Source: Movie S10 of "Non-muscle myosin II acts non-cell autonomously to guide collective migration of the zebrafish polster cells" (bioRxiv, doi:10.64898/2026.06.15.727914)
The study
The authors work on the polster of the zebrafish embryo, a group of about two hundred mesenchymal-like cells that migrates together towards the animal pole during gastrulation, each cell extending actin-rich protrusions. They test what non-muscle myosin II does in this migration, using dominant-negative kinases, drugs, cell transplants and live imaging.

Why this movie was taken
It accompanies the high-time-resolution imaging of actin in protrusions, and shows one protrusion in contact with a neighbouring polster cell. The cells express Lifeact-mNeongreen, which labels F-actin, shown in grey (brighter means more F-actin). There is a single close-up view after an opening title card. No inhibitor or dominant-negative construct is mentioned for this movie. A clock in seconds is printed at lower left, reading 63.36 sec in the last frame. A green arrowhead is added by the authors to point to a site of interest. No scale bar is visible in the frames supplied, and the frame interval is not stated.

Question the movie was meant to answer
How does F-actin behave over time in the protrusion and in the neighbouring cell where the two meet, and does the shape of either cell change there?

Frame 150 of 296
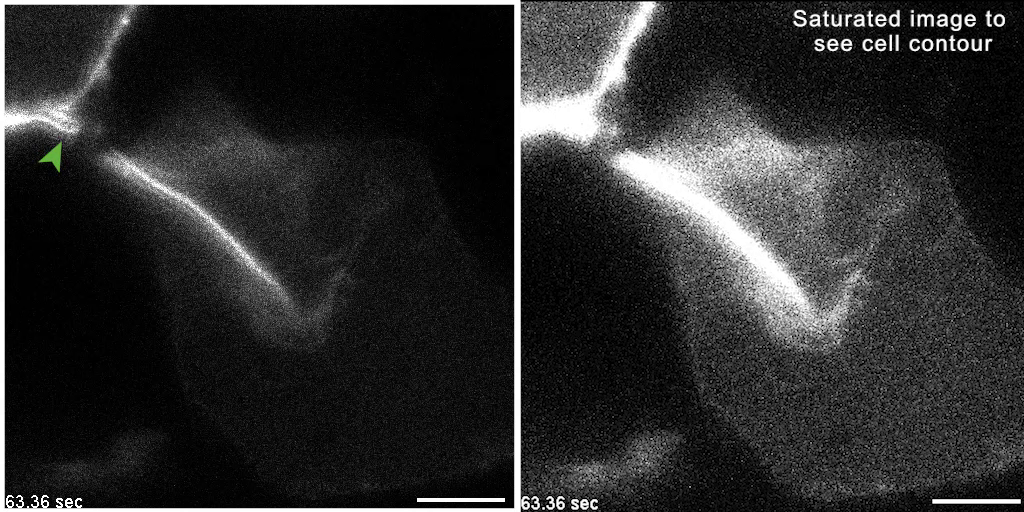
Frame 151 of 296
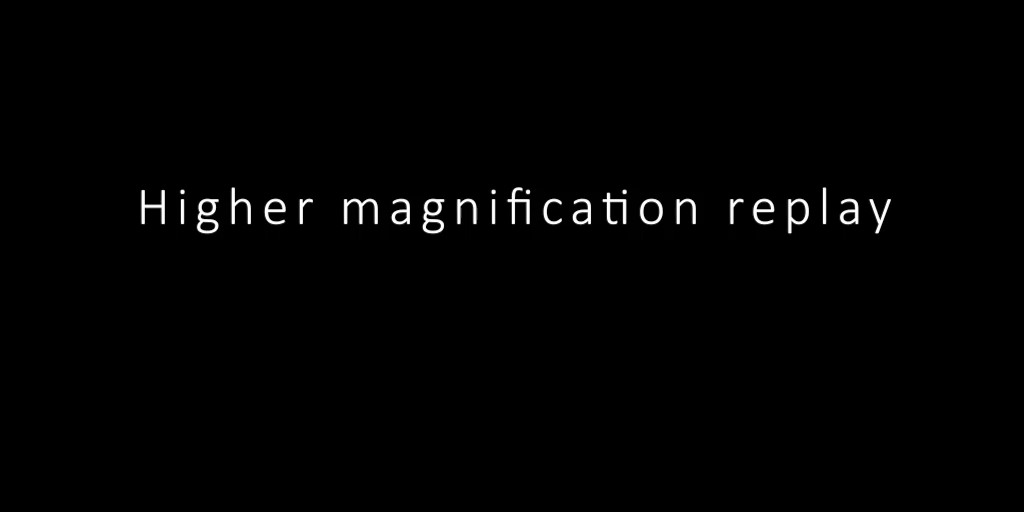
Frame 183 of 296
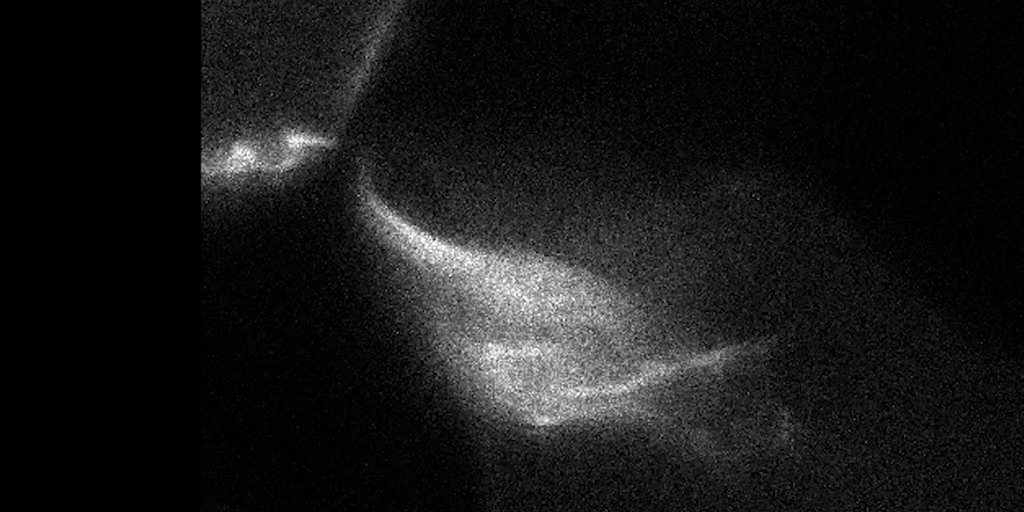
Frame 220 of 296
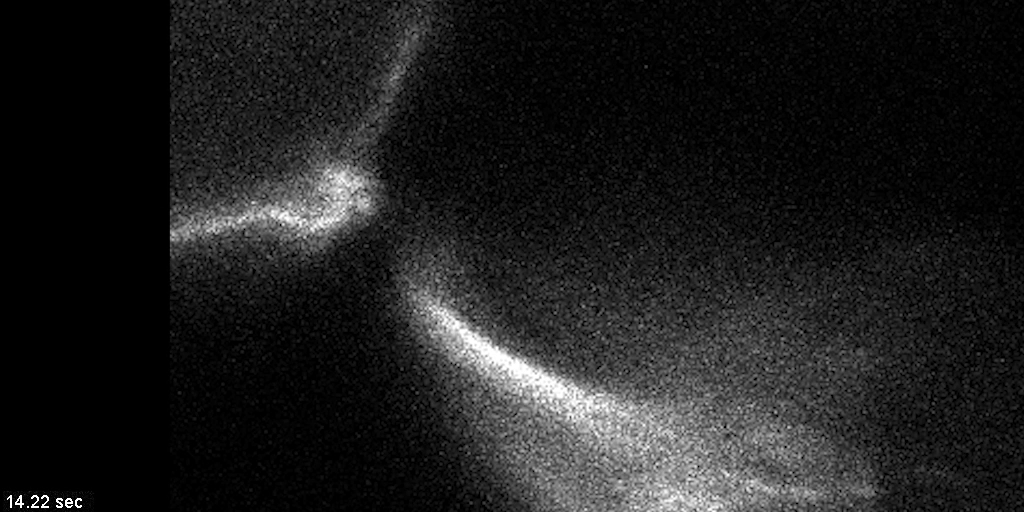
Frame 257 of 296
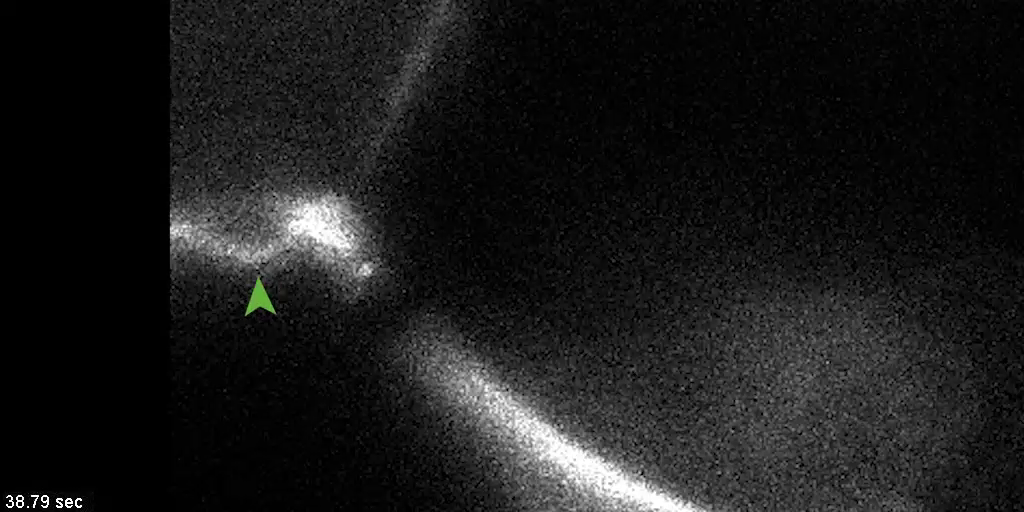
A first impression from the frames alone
The neighbour's cortical clumps converge faster than its corner moves and close into a dark-centred ring, then a knot. Seen: several F-actin clumps on the neighbour's lower edge move toward the corner between about 4 and 14 s, form a ring-like outline, then a compact mass, while the edge behind becomes thin and smooth. A cortex simply translated by a pull at one point would keep its spacing from the corner, so the actin layer seems to slide or fold relative to the corner. Inference: cortical flow toward an adhesion under load, a membrane fold, or an early endocytic or macropinocytic cup with F-actin walls. The apparent excess of corner F-actin over what the nearby edge loses suggests added assembly or inflow as well.

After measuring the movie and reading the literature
Actin layer slides past stalled corner, crumples
In one pair of migrating zebrafish cells, the actin layer on the lower edge of the contacted cell slides steadily toward its corner and, once the corner's tip stops advancing, crumples into a bright knot that the authors already flag as buckling.

What cannot be tested comes first: there are no volumes, no membrane or myosin label for this pair, and no treatment of the neighbour alone. This is one event in one pair of cells; none of four other movies offers a comparable engaged pair.

The first reader saw F-actin clumps on the contacted cell's lower edge run toward its corner, close into a ring and become a knot. The run and the knot are real. The ring is not a new structure.

The left clump moves steadily, about 4.5 px/s early and 4.9 px/s later. The corner's tip first keeps pace, then stalls. The gap between them is flat and then closes at 5 to 6 px/s; a break placed by the data falls at 8.9 s (permutation p=0.007, 11 time points). Over the full interval the trend alone does not exclude zero. Against the cell's side edge, however, the clump gains from the start, 3.4 then 5.1 px/s. So the lower cortex slides relative to that edge all along, and the tip's stall turns sliding into pile-up.

Corner signal rises from 185k to 658k units as the left edge falls from 382k to 211k. The total rises 37% with cytosol and side edge steady. That excess goes beyond folding, but inflow from outside the crop or plane, or assembly, could supply it.

The dim centre is present at 0 s between two strands and is squeezed. The hole test gives 6-18 grey levels, against 65 for painted rings and up to 11.5 for filled discs. Blur from two walls can explain the centre's brightness, so an endocytic cup is unsupported.

The best reading is cortex sliding into a stalled tip and crumpling (0.55). A ruffle passing through focus (0.22) or the neighbour's own protrusion cycle (0.14) remain. Who drives the sliding is unknown. A tip pull alone should stretch cortex behind it, which is an inference; and the tip's early motion is sideways while the protrusion's end moves mainly down. Towing is therefore not demonstrated.

The authors already flag the outcome: their arrowhead marks this knot from 16.8 s and a second bend from 36 s, and their text calls it cortical actin buckling. Figures 5, 6 and 7 do not plot it. Actin gain at stretched junctions and buckling of contractile sheets are known separately. What is left as new is the timing, in 1 of 1 event. Fast volumes with membrane and myosin labels, and myosin inhibition in the neighbour only, would decide it.

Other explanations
1. Ruffles or a fold crossing the focal plane: about 0.22. For: single plane; total signal up 37%. Against: the clump is followed at steady speed, cytosol and side edge are steady. Not excluded.
2. The neighbour's own protrusion or bleb cycle, contact incidental: about 0.14. For: the tip advances while the side edge hardly moves and goes sideways; zebrafish mesendoderm makes blebs and actin protrusions (abstracts, PMC2994655, PMC5010735). Against: later corner descent accompanies the protrusion's withdrawal.
3. New actin assembly at the contact as main cause: about 0.06; may contribute. For: corner gain about 470k exceeds loss of about 190k from left plus middle. Against: inflow from beyond the crop, focus and thresholding uncontrolled.
4. Endocytic or macropinocytic cup: about 0.02. Against: hollow pre-exists, no closed ring while the test detects painted ones, blur accounts for centre.
5. Drift or display artefact: about 0.01. Clump moves relative to both tip and side edge; background steady; repeated frames are held duplicates.

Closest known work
Nearest: the source preprint itself (opened in part): same event, named buckling. Left as new: the measured timing, with cortex sliding steadily while the tip first keeps pace and then stalls, in 1 of 1 event.
PMC6481720 (passages opened): stretching a cell-doublet junction recruits actin to the stretched side within 2 min, not the compressed side. Same: actin gain at a loaded contact. Differs: cultured cells, slower, no reported transport of clumps or folding in the passages read.
PMC6018151 (passages opened): reconstituted contractile actomyosin sheets buckle. Same: buckling of an actomyosin layer. Differs: cell-free, no neighbour or contact.
Abstracts only, not opened: PMC2994655 and PMC5010735 (zebrafish mesendoderm blebs and protrusions), PMC10043271 (membrane tension and model cortex), PMC4632591 (bleb retraction model).

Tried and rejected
Newly formed closed ring: rejected; fill-hole test 6-18 levels, painted rings 65-67, filled discs up to 11.5. Cup: centre not interpretable because of blur. 'Faster than the corner throughout': rejected for 0-6.5 s against the tip. My earlier reading that cortex and corner first move as one body: narrowed, because the side edge moves only 1.1 px/s then and the clump gains on it at 3.4 px/s. Column-profile correlation velocities: unstable where the edge has no features, used only for peak positions. S8 as a repeat: tracking did not support it. Assembly from the F-actin budget: not separable from inflow or focus. Inextensible buckling: traced contour is not conserved after 9 s, though the late trace is unreliable.

